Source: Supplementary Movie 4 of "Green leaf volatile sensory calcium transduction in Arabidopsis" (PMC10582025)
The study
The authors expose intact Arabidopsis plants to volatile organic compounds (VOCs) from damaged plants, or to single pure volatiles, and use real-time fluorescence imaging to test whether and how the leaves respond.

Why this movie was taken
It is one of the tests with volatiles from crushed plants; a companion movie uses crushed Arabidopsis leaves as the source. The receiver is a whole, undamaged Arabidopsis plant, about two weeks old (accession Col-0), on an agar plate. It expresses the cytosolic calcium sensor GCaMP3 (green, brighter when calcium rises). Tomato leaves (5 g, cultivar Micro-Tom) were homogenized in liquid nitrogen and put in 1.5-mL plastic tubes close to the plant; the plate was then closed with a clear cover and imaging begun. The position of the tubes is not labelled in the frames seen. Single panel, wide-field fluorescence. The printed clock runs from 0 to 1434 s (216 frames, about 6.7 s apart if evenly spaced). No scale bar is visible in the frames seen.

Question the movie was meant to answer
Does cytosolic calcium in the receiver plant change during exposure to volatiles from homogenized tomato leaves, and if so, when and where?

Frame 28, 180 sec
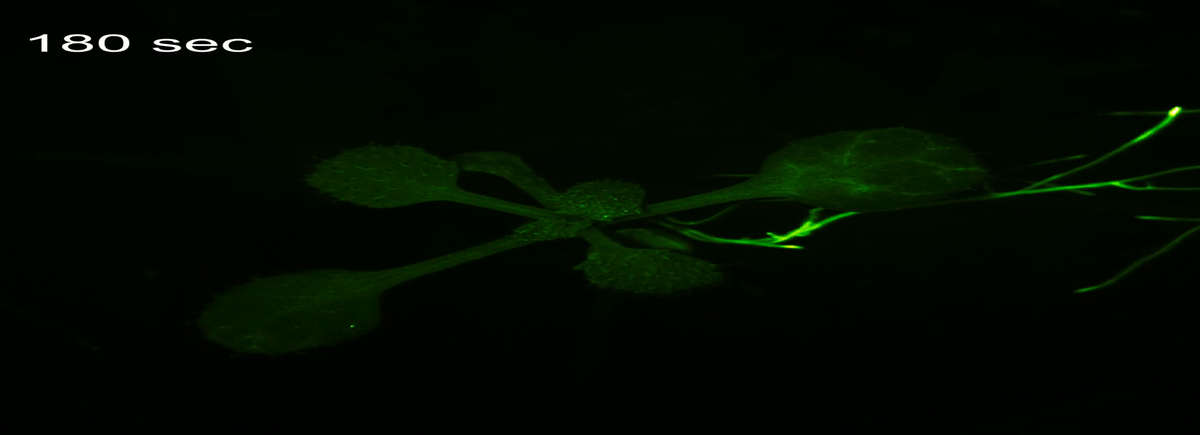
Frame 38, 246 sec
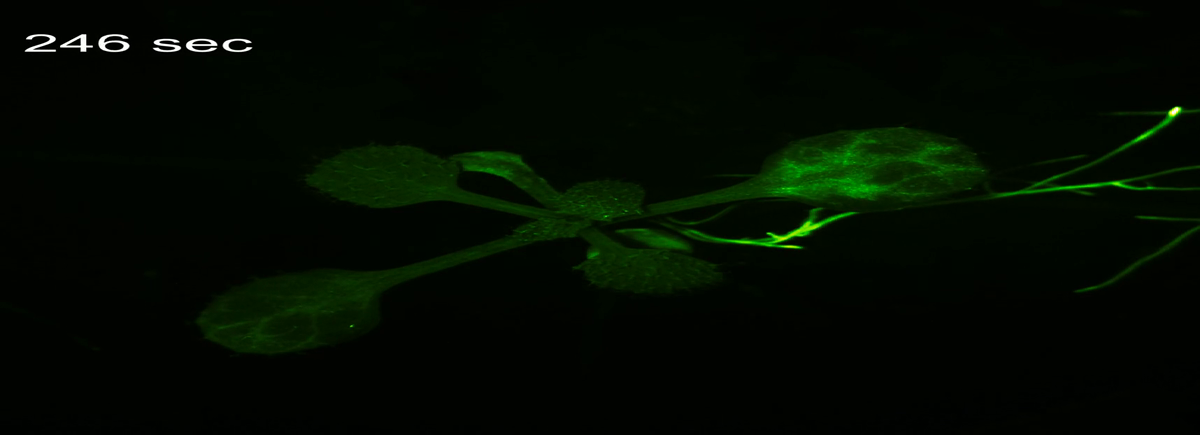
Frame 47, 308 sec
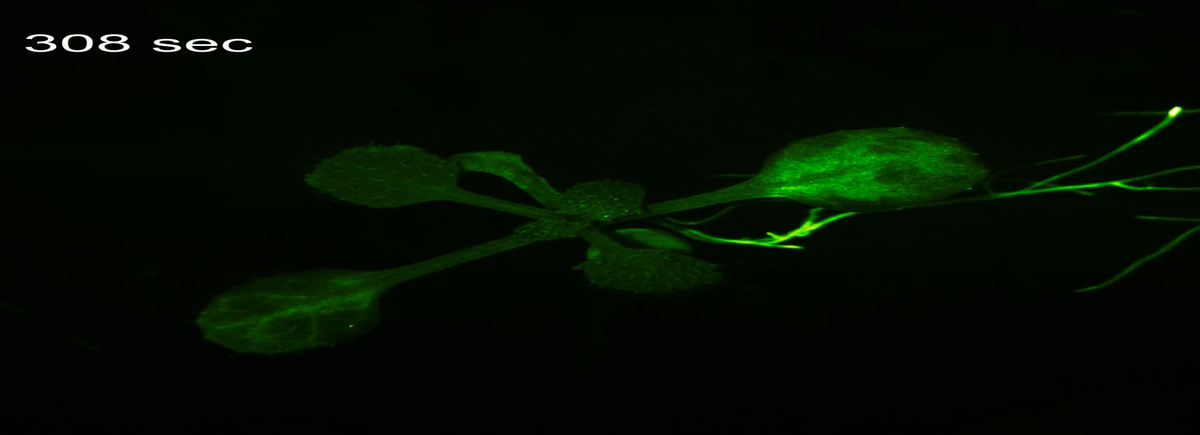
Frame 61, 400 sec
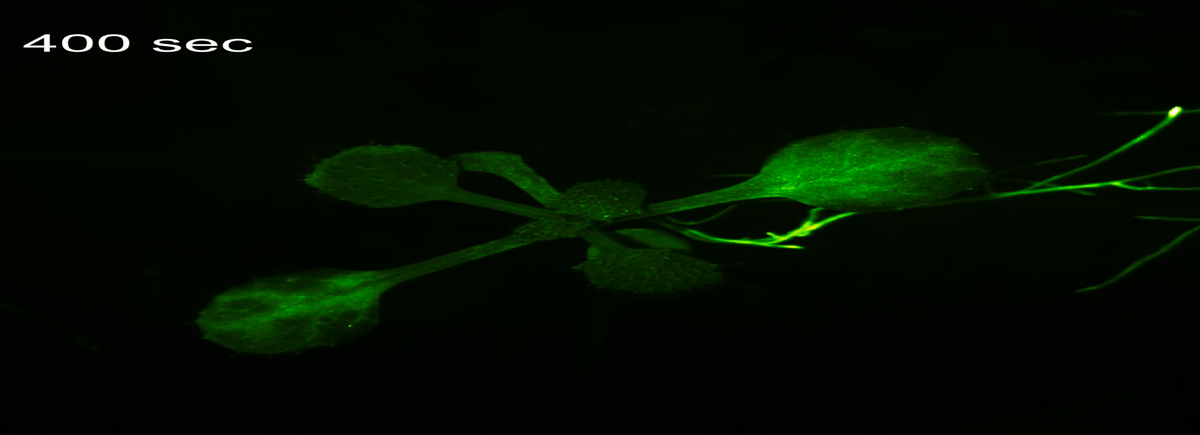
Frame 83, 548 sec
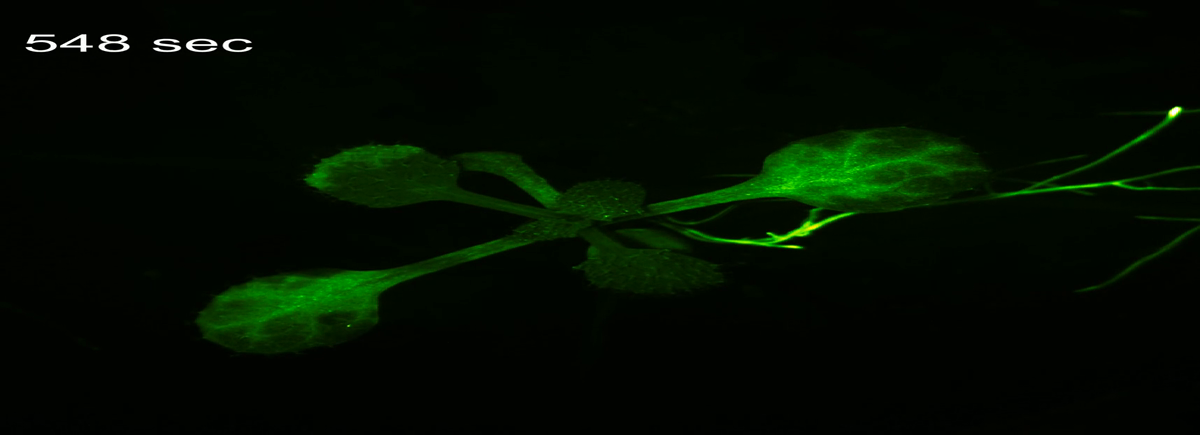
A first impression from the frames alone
A spot of calcium opens into an expanding ring. The earlier notes followed a spot at about 320 s that became a ring by about 352 s and widened and faded by 400 s. Rise at the edge with recovery at the centre is what an excitable medium makes: cells pass excitation outward and then become briefly refractory. Most of the leaf shows slow, sustained filling instead, so this would be a rare place where short-range propagation separates from local entry. Vapour spreading inside the leaf from one pore, with a brief cell response, could give the same shape.

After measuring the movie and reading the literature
Point-like calcium bursts open into slowing rings
In one leaf of a plant exposed to vapour from crushed tomato leaves, and at four points in a second plant exposed to crushed Arabidopsis, a tiny calcium flash opened into a small ring or crescent that faded within roughly 0.2 mm, resembling the known ripple around a pinprick or a touched leaf hair, but what set it off was not tested.

Two tests that the causal claim needs are missing: no mock-exposed plant was among the movies opened, and nothing here identifies a messenger, a channel or a dying cell. The test that was meant to separate diffusion from regenerative spread, radius against time, came out mixed. What follows is therefore a firm observation with an inferred mechanism.

The ring is real. Beside the midrib of L1 a compact spot flares at 321 s, its middle darkens by 341 s, and a rim moves left, right and down until it is lost near 200 µm at about 440 s. It is not an areole border filling in place. Corrected for the stretched picture, with a scale inferred from Fig. 2b, it is nearly round.

It repeats, so it is not a single oddity. In Movie 3, with crushed Arabidopsis, 4 of 5 isolated bursts inspected develop a rim round a dark centre: two near-complete rings, one crescent, one round an already bright speck. That makes five in two plants. No ring was recognised in the two hexenal movies or in Movie 7's shielded rosette, and none was clear in the caterpillar movie, but broad filling and detector noise make these weak negatives.

The main crest slows from about 3 to 1 µm/s, and crest height falls with distance in 4 of 4 rings. A signal that fades as it goes suits a messenger released at a point better than an excitable wave. Yet distance squared is preferred only over the full main ring (7/7 fits) and in M3a (6/9); it loses over the main ring's first 150 µm (0/7) and in M3b (1/6). The main exponent is 0.28-0.38, below diffusion's 0.5. Apparent D for the main ring is near glutamate's 116 µm²/s, but M3a is about three to four times higher. Refractory cells are neither needed nor excluded.

A bursting cell is not supported as the source: 0 of 6 centres end dimmer than at the movie's start, and 2 of 6 sites fire twice.

Radial, slowing calcium waves after needle wounds or touch are known (PMC9586480), as are waves around flicked trichomes (PMC8904797) and aphid stylets (PMC5614317). What is left as new is their appearance in volatile-exposed leaves with no reported wound or touch. The source passages read do not mention it, and Fig. 2's frames and leaf averages step over it. Mock exposure at the same frame rate, a dead-cell stain and glr3.3 receivers would decide.

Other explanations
1. Regenerative excitable wave with refractory centre (first reader): about 20%. For: constant speed fits the first 150 µm of the main ring (r² better in 0/7) and M3b (1/6) as well or better. Against: crest height falls in 4 of 4 rings and the main front slows and stops. Centre recovery alone does not show refractoriness, and refractoriness was not tested; the second flash at the main site comes some 500 s later.
2. Vapour entering one pore and spreading inside the leaf: about 10-15%. Fits the paper's stomatal entry model. Against: isolated sudden points, far fewer than stomata; free gas diffusion is far faster unless absorption slows it (established knowledge, not measured).
3. Trichome or other mechanical trigger, a sub-case of the best explanation, about 15% within it. For: flicked trichomes give concentric waves at 1.0 µm/s; M3e sits by bright trichome-like specks. Against: no hair seen at the main centre, nothing seen touching the leaf; resolution is poor.
4. Small sap-sucking insect: under 5%. Aphids give local signals at 5.9 µm/s; no moving body seen.
5. Artefact, drift or fixed areole outline: under 3%; the crest moves on three sides and the form recurs in Movie 3.

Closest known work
Nearest: PMC9586480 (Bellandi 2022, opened, passages). Same: radial local calcium waves that slow with time, 7.5 µm/s (wound) and 11.8 µm/s (touch) at first, GLR3.3-dependent; wound glutamate front exponent 0.494, D 116 µm²/s. Differs: deliberate wound or touch there; none is reported here; exponent here is 0.28-0.38 in the main ring and unsettled in others.
PMC8904797 (Matsumura 2022, opened, passages): concentric waves from flicked trichomes, 1.0 µm/s. Same form; trigger differs.
PMC5614317 (aphid feeding with GCaMP3, opened, passages): local signals at 5.9 µm/s; insect present.
PMC12187931 and PMC8700420: abstracts only.
Left as new: only that such rings occur in leaves under volatile exposure with no reported wound or touch, 5 rings or crescents in 2 plants.

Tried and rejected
Fixed areole outline: rejected, crest moves. Splice, saturation and drift in the main ring: rejected. Square-root law: suggested in the main ring and M3a, not upheld in M3b or the first 150 µm of the main ring, so not claimed. Some fits failed to converge; frames are 4.5-6.7 s apart and rings span few pixels. Cell lysis: not supported, 0 of 6 centres fall below their starting level and 2 of 6 sites fire twice; my first version overread the dimming. Transient detector picks up the known ring (prominence 60) and the Movie 3 rings but gives many unspecific hits in Movies 1 and 7. Literature search for hexenal vapour causing cell-level local waves returned no such report beyond the source paper.

